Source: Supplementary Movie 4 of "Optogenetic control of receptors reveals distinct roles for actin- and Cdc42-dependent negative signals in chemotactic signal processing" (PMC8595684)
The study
The authors use human neutrophil-like cells (differentiated PLB-985, a subline of HL-60) to ask how signals from chemoattractant-type receptors are processed on the way to Cdc42, a small GTPase linked to the cell front. They also made a clonal CDC42-knockout line with CRISPR/Cas9.

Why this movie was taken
It is part of the basic description of the knockout line. Unstimulated cells move randomly in the thin space between glass and an agarose layer and are imaged by TIRF, which shows the part of the cell close to the glass. A control cell and Cdc42-knockout cells are shown one after another, not side by side; title cards separate or introduce clips, and the order of the clips is not certain. Grey level is fluorescence intensity, not Cdc42 activity; the fluorophore is not stated for this movie (probably the membrane-anchored Cdc42-TomKat sensor, both channels summed). A clock in seconds is printed; the frame interval is not stated. Scale bar 15 µm.

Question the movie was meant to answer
How do cell shape and movement over time compare between cells with and without Cdc42?

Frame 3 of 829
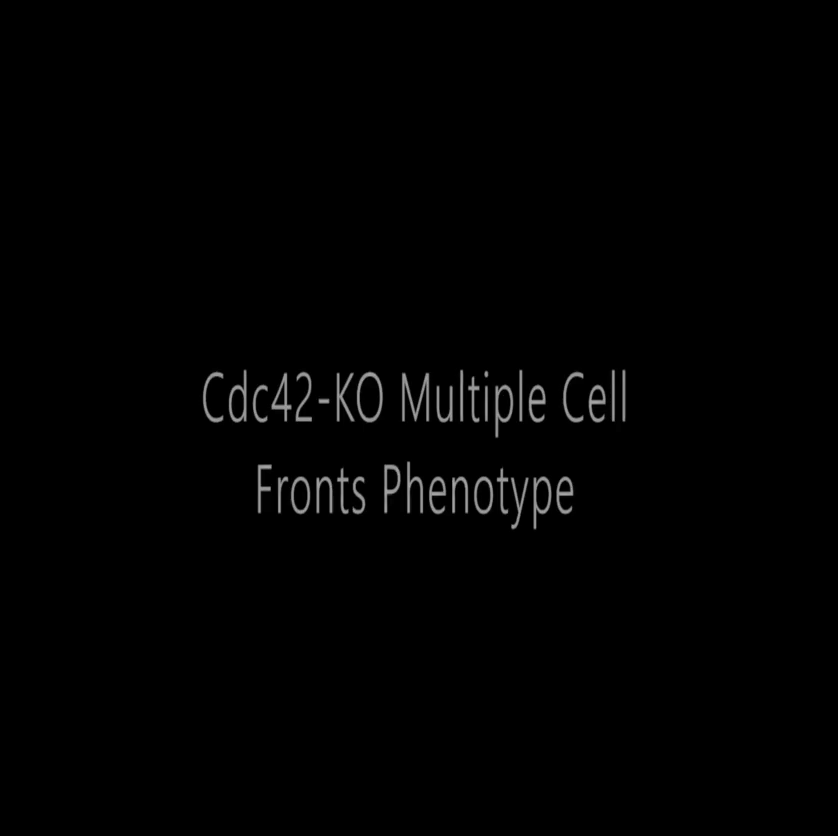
The system is a human neutrophil-like cell, a differentiated PLB-985, crawling without any attractant in the thin gap between glass and agarose. In neutrophils generally, Rac drives branched actin growth through the WAVE and Arp2/3 complexes to push out a broad front, while RhoA and myosin II contract the sides and rear. Positive feedback strengthens a front, and competition for shared components, membrane tension and rear contraction suppress rivals, so one front usually wins and the cell keeps its direction until that front turns or is replaced. Cdc42 is normally active at the front, and earlier work implicates it in steering, in keeping the front stable, and in supporting myosin activity at the rear.

The CDC42 knockout tests whether a cell lacking this GTPase can still protrude, and whether it can still hold itself to one front. If Rac and Arp2/3 suffice for protrusion, lamellipodia should still form but may compete without a clear winner, probably splitting or stalling the cell.

No cell is visible yet: the card names a knockout phenotype, "multiple cell fronts", without saying whether a control or a knockout cell comes first. That is the authors' label, still to be checked against how the fronts form, persist and retract. Fluorescence will report the glass-facing footprint, not Cdc42 activity.

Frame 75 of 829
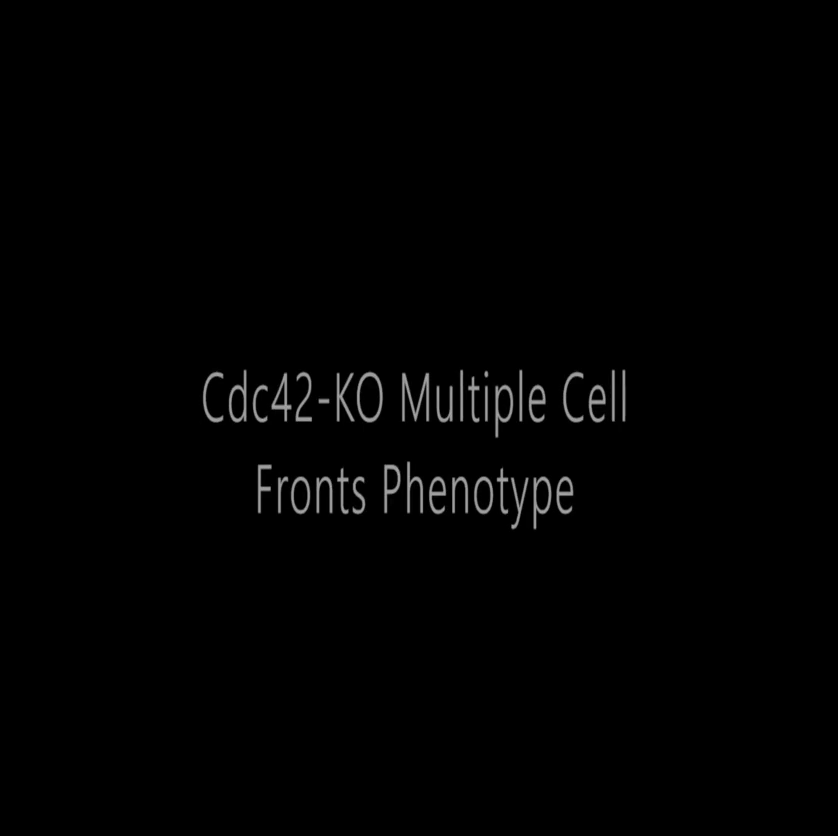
The knockout cell has not appeared yet: the title card stays up for the whole interval, so nothing here bears on how a neutrophil-like cell behaves without Cdc42, and the "multiple cell fronts" label remains untested.

When the cell appears, the useful distinction will be between two ways of ending up with several fronts. If one lamellipodium splits and both halves keep advancing, the cell probably fails to suppress a rival within its existing front. If new protrusions start along the sides or rear, weakened myosin contraction there is the likelier fault. The lifetime of each front, and whether one retracts as another grows, will show whether competition between them still works.

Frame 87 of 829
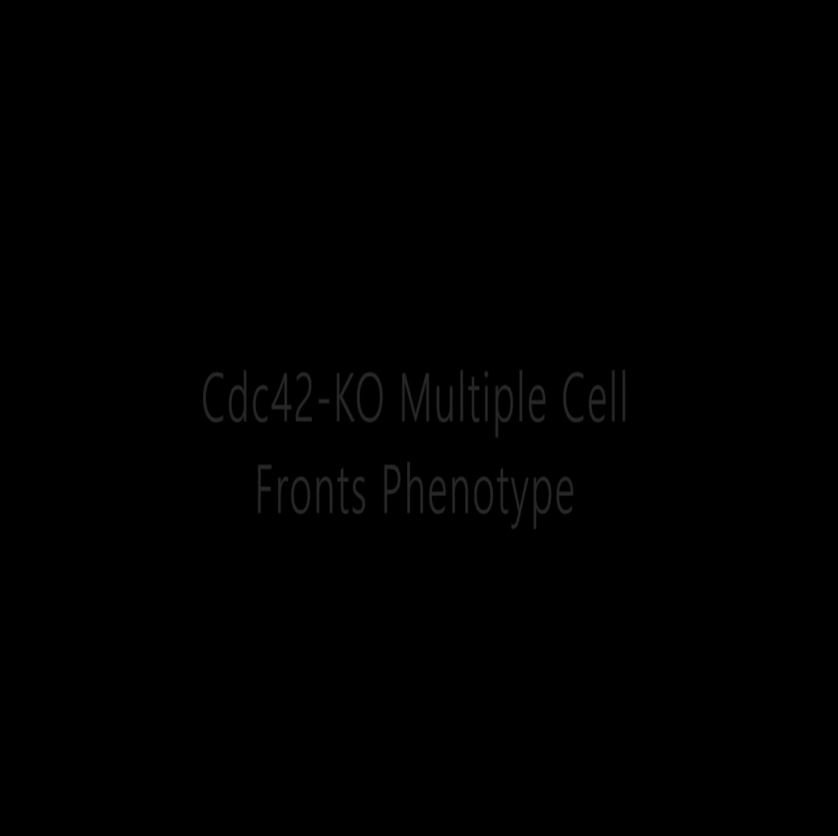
The knockout cell is still not on view: only the title card is present, now fading out, so this interval says nothing about how a neutrophil-like cell protrudes or steers without Cdc42. The fade is an edit between clips, not a change in fluorescence or in any cell.

The cell that follows will probably already be crawling when it first appears, since these cells move spontaneously without attractant. Its first footprint may therefore show several fronts whose origin was not recorded, and shape alone would not separate a split lamellipodium from a new protrusion at the side or rear. Only fronts that form during the clip can settle that. Because the card names one phenotype, the clip was probably chosen to illustrate it, so it can show how several fronts behave in a knockout cell but not how often this happens across the line.

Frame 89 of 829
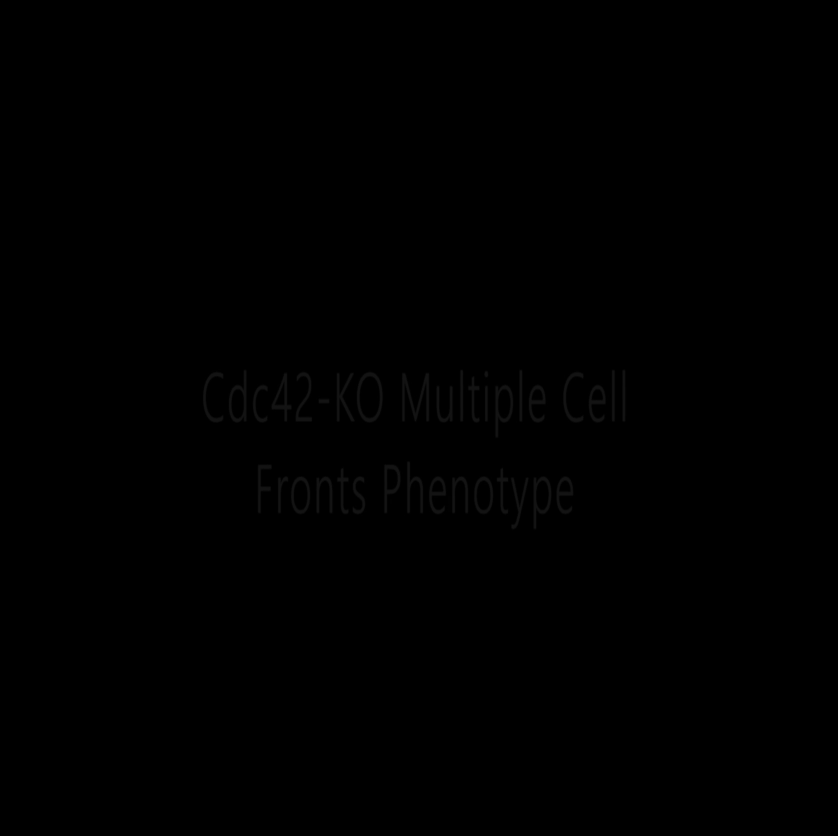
The knockout cell is still out of view: the title card has almost finished fading, so these two frames add nothing about how a neutrophil-like cell protrudes or polarises without Cdc42, and the "multiple cell fronts" label stays untested.

One point is worth settling before the cell appears. A broad or lobed footprint would not by itself mean several active fronts, because TIRF shows only membrane close to the glass, and a retracting tail or a passively spread side can also look like a lobe. A lobe counts as a front only if its edge advances over later frames, which would probably mean Rac and Arp2/3 are driving actin growth there. If two such edges advance in different directions at once, they should pull against each other, and the cell body would probably stretch or stall until one gives way.

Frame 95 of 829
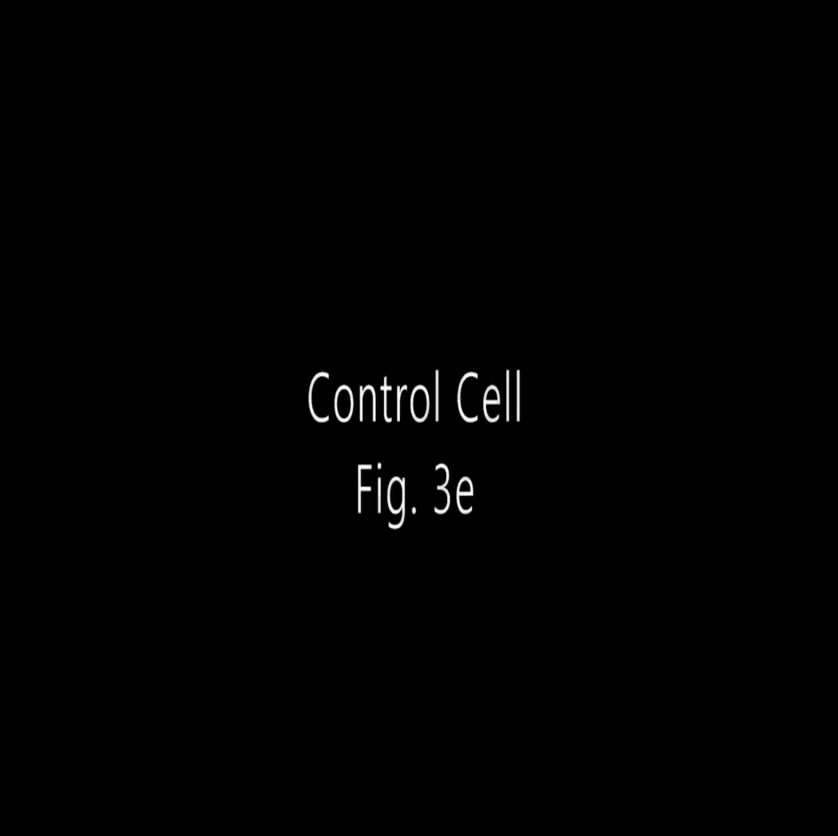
The next cell will be a control that still has Cdc42, not a knockout: a card reading "Control Cell" follows the phenotype card, which therefore serves as a heading for the whole comparison. No cell has appeared yet, so the phenotype remains untested.

Seeing the control first is useful because unstimulated neutrophils do not keep a perfectly single, steady front. In other studies of neutrophil-like cells, a leading lamellipodium often widens and briefly splits, and the cell turns when one half wins and the other retracts. A second lobe in this control would therefore not be abnormal. What should set the baseline is how quickly the cell resolves competing lobes and whether its rear keeps retracting behind the winner. Knockout cells would then need to hold rival fronts longer, or form them in other places, to support a role for Cdc42.

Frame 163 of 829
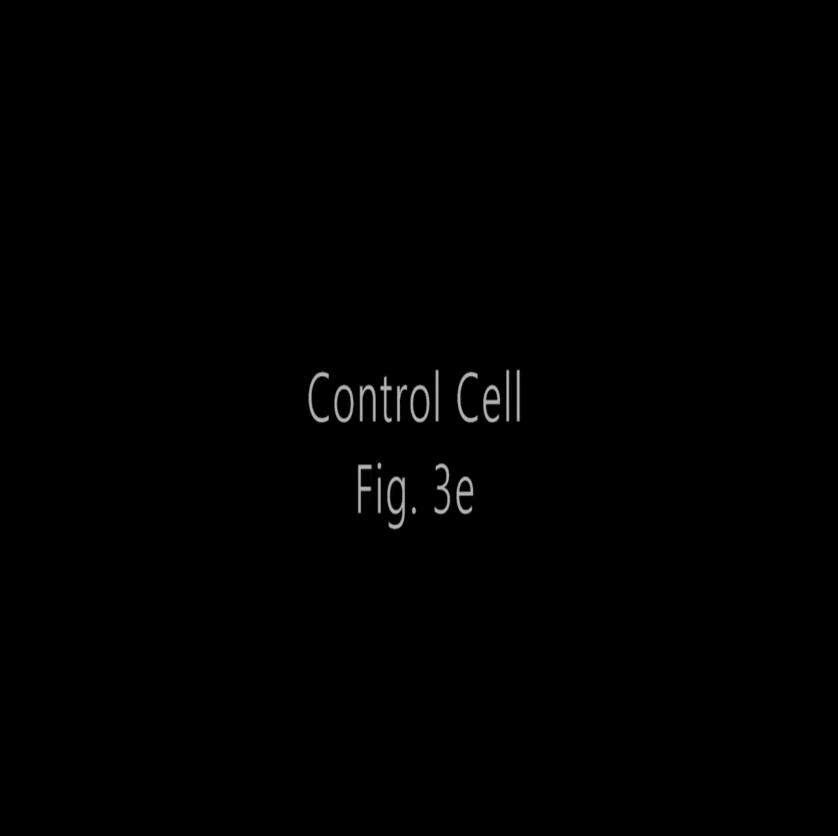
The control cell has not appeared yet: its title card stays up and then starts to fade, so this interval shows nothing of how a neutrophil-like cell with Cdc42 moves, and the baseline is still unmeasured.

One limit on the coming comparison comes from the confinement. Under agarose, the gel presses the cell into a thin layer, and in other work on confined leukocytes this flattens the cell and lets it crawl with little adhesion. The TIRF footprint should therefore follow most of the cell outline, which makes advance and retraction easier to read. Confinement itself can also alter myosin contractility and front shape, but control and knockout cells should share that effect, so differences in how they keep a front would more probably come from losing Cdc42, or from ordinary variation between cells, which one control cell cannot rule out.

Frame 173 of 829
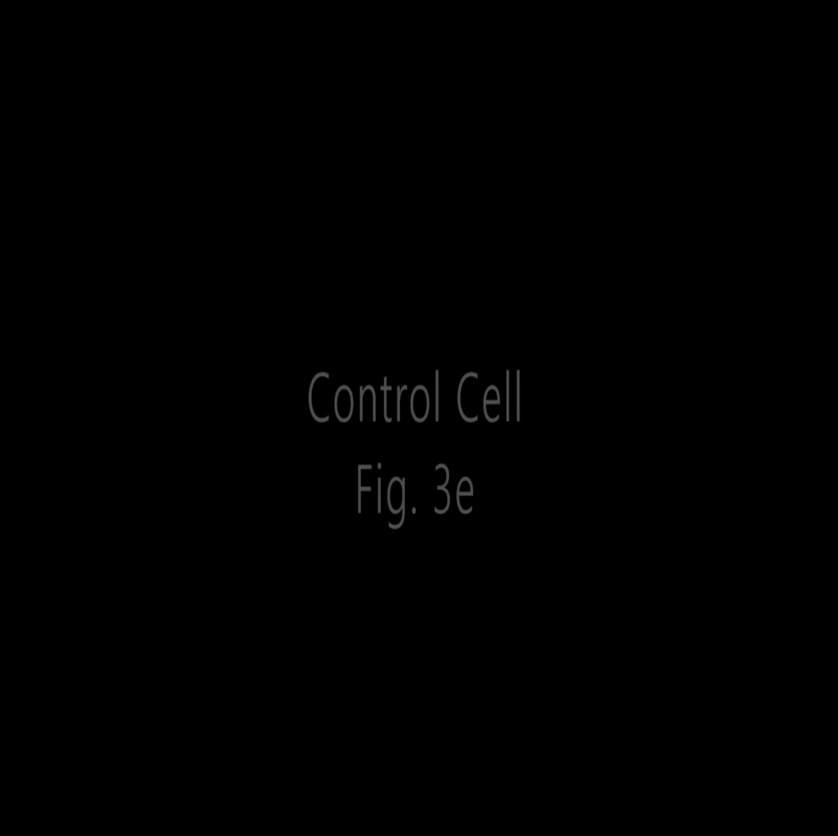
The control cell is still out of view: its title card has only faded further, so this interval adds nothing about how a neutrophil-like cell with Cdc42 moves, and the baseline remains unmeasured.

The time scale will matter once the cell appears. In other work, neutrophil-like cells under agarose crawl at roughly 10 µm per minute or faster, covering about a body length in a minute or two, and their lamellipodia can form or collapse within tens of seconds. Competition between fronts should therefore be judged against the printed clock rather than the pace of playback. If Cdc42 helps one front dominate, the control cell should probably retract a losing lobe within that sort of time while its body follows the winner. A lobe that lasts much longer in a knockout cell would then point to weaker competition.

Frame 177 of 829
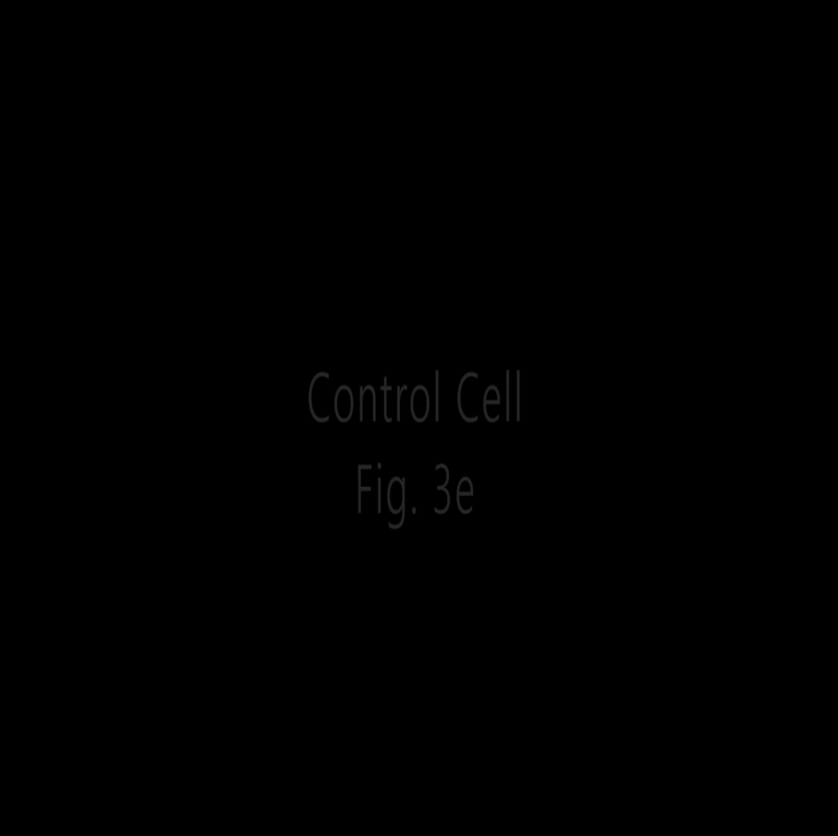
The control cell is still not on view: its title card has almost faded out, so this interval adds nothing about how a neutrophil-like cell with Cdc42 protrudes or steers, and the baseline remains unmeasured.

One further point will help in reading the control. The rear is as informative as the front, because in neutrophils generally RhoA and myosin II pull the tail in and help keep new protrusions from starting there. If the control cell's rear stays narrow and moves up in step with its leading edge, front and back are probably well coupled. If the tail lags and then snaps forward, adhesion or uneven contraction is probably holding it back, which would stretch the cell without any second front. That distinction should carry over to the knockout cells, where an elongated shape could come from a poorly retracting rear as well as from rival fronts.

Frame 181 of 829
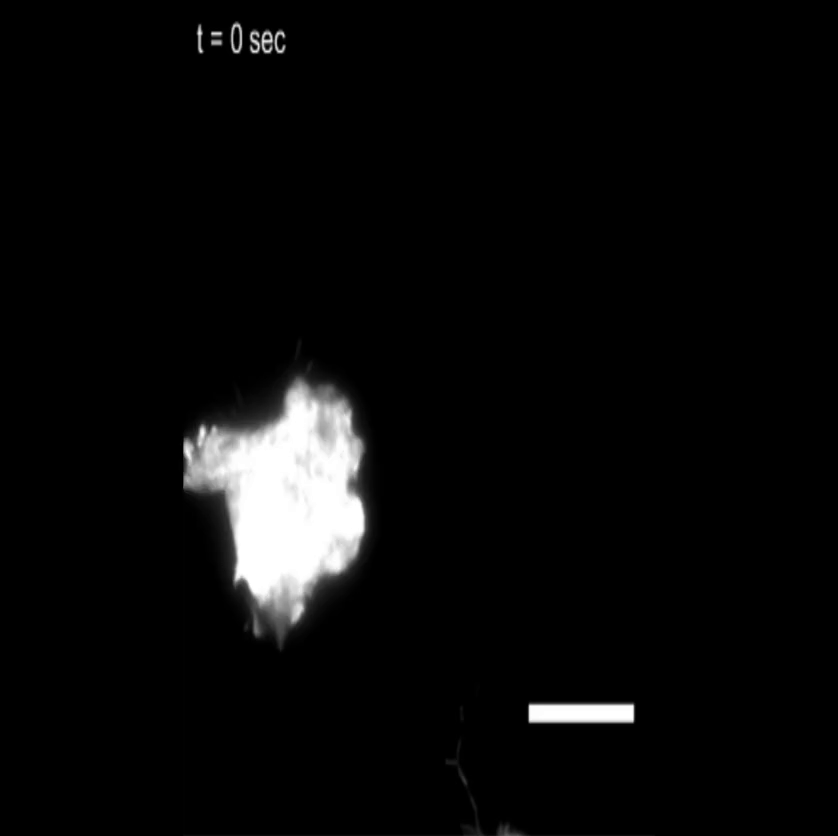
The control cell, which still has Cdc42, is now in view. It is already spread and irregular rather than showing one clean front and a narrow tail. One side has a broad, ruffled margin with a notch between two lobes, as a lamellipodium pushed by branched actin might look. Away from it, one end tapers to faint points, which are probably retracting membrane, and a side arm runs out of the field, so its tip cannot be judged. The clock still reads 0 s and the outline has not moved, so none of these lobes yet counts as a front.

This supports the earlier caution that lobes are not in themselves abnormal: a cell with Cdc42 can have several. The test is how soon it settles on one. Fine threads beside the cell are probably retraction fibres or filopodia. A separate branched strand farther away is probably membrane left by, or attached to, another cell just entering the view. Saturated signal over the cell body hides internal differences, leaving the edges as the useful evidence.

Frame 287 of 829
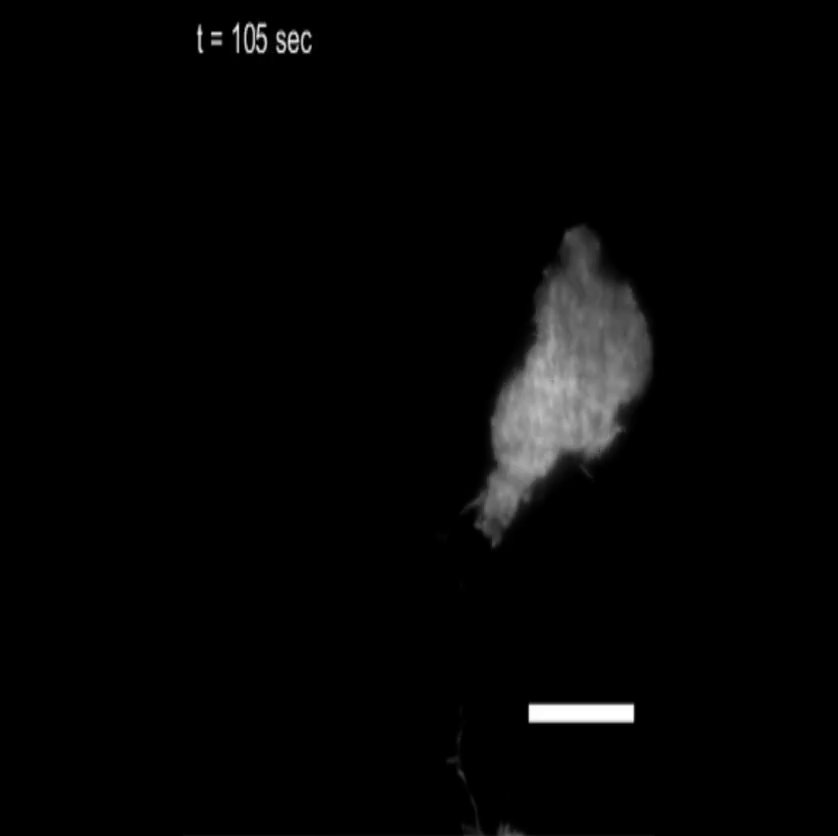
The control cell settles its lobes into one working polarity and crawls. At 6–12 s the tapering end I took for retracting membrane pushes out as a lobe beside the broad margin; by about 24 s the notch between them fills, so these two protrusions fuse instead of one being retracted. By about 36 s they form one broad, smooth lamellipodium, while the remaining lobe has shrunk to a spike, which disappears by about 42 s. The side arm I could not judge turns out to be the rear: it draws in as a narrow knob trailing retraction fibres, probably pulled by RhoA and myosin II against lingering adhesion.

From about 45–50 s the cell turns without a rear front taking over. One flank of the lamellipodium extends while the other draws back, as expected if Rac-driven actin growth shifts along an existing front. The tail is necked by 48 s and again near 80 s but keeps following. The body covers roughly 42 µm in 105 s, about 24 µm per minute and nearly along its own path. A small leading lobe beside the broad edge at the end may begin another split.

The overall dimming is probably bleaching or uneven illumination. The distant strand stays put, so it is more likely residual membrane than a crawling cell.

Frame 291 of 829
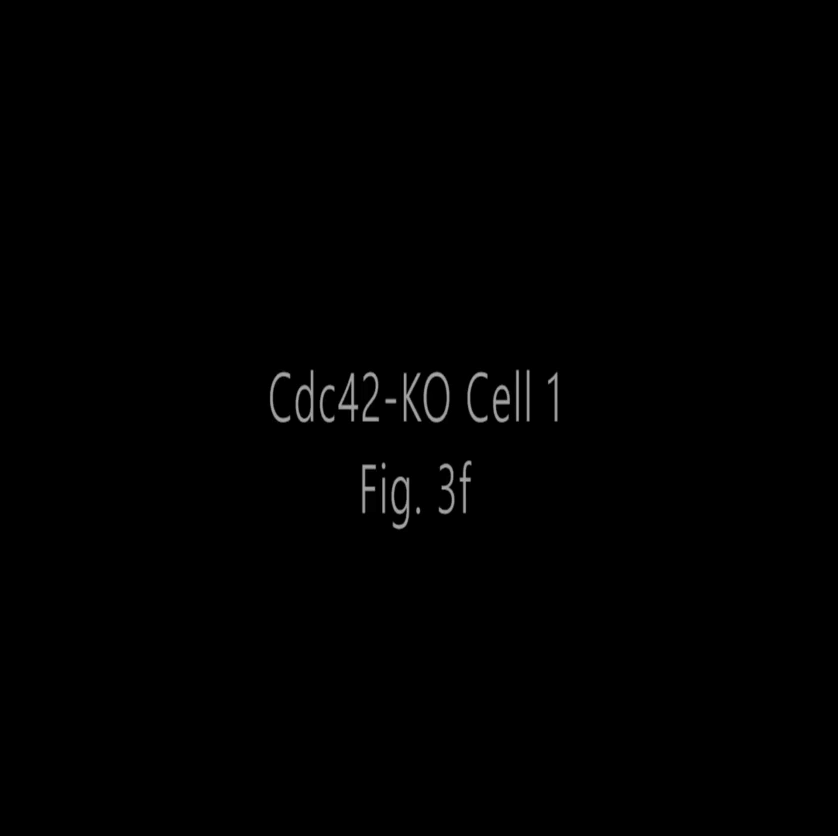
The control clip ends at 105 s with the cell still polarised, so the fate of the small leading lobe is unknown; I can't say whether this cell was starting a second split or just turning again. The baseline is therefore one resolved competition, settled within about 36 s, followed by a turn made along an existing front with the tail in tow.

A card now names the first Cdc42-knockout cell, which has not yet appeared. Because the line is a clone, its cells have had time to adapt: related GTPases or Rac could probably take over part of Cdc42's work, so normal behaviour here would not prove Cdc42 unimportant. Conversely, a defect could come from clonal variation unless restoring Cdc42 corrects it, which the cards so far do not mention. The clearest sign of lost coordination would be two edges advancing apart for well over 36 s while the body makes little headway.

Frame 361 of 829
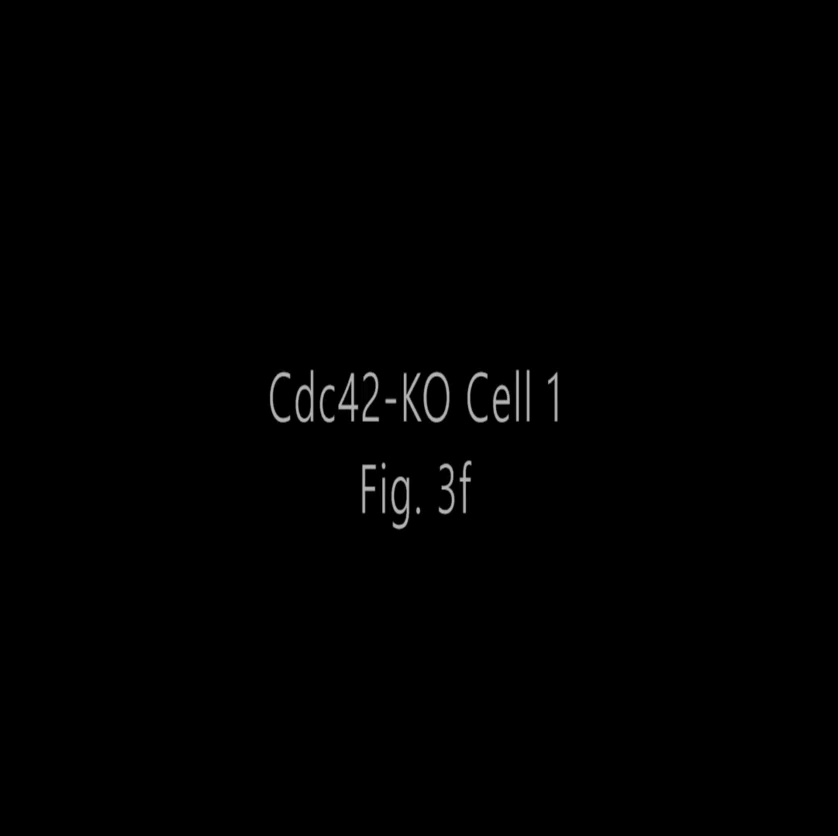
The first Cdc42-knockout cell has not appeared yet: its title card stays up and is starting to fade, so this interval adds nothing about how a neutrophil-like cell moves without Cdc42.

When the cell does appear, edge speed and body displacement should be read separately, because they report different parts of the machinery. If its edges advance about as fast as the control's lamellipodium but the body gains little ground, Rac and Arp2/3 are probably still building actin well and the loss lies in coordinating fronts. If the edges themselves creep, protrusion is probably impaired too, since Cdc42 can also feed Arp2/3 through WASP. The control covered roughly 40 µm in 105 s, but that is a single cell, so only a large difference would mean much.

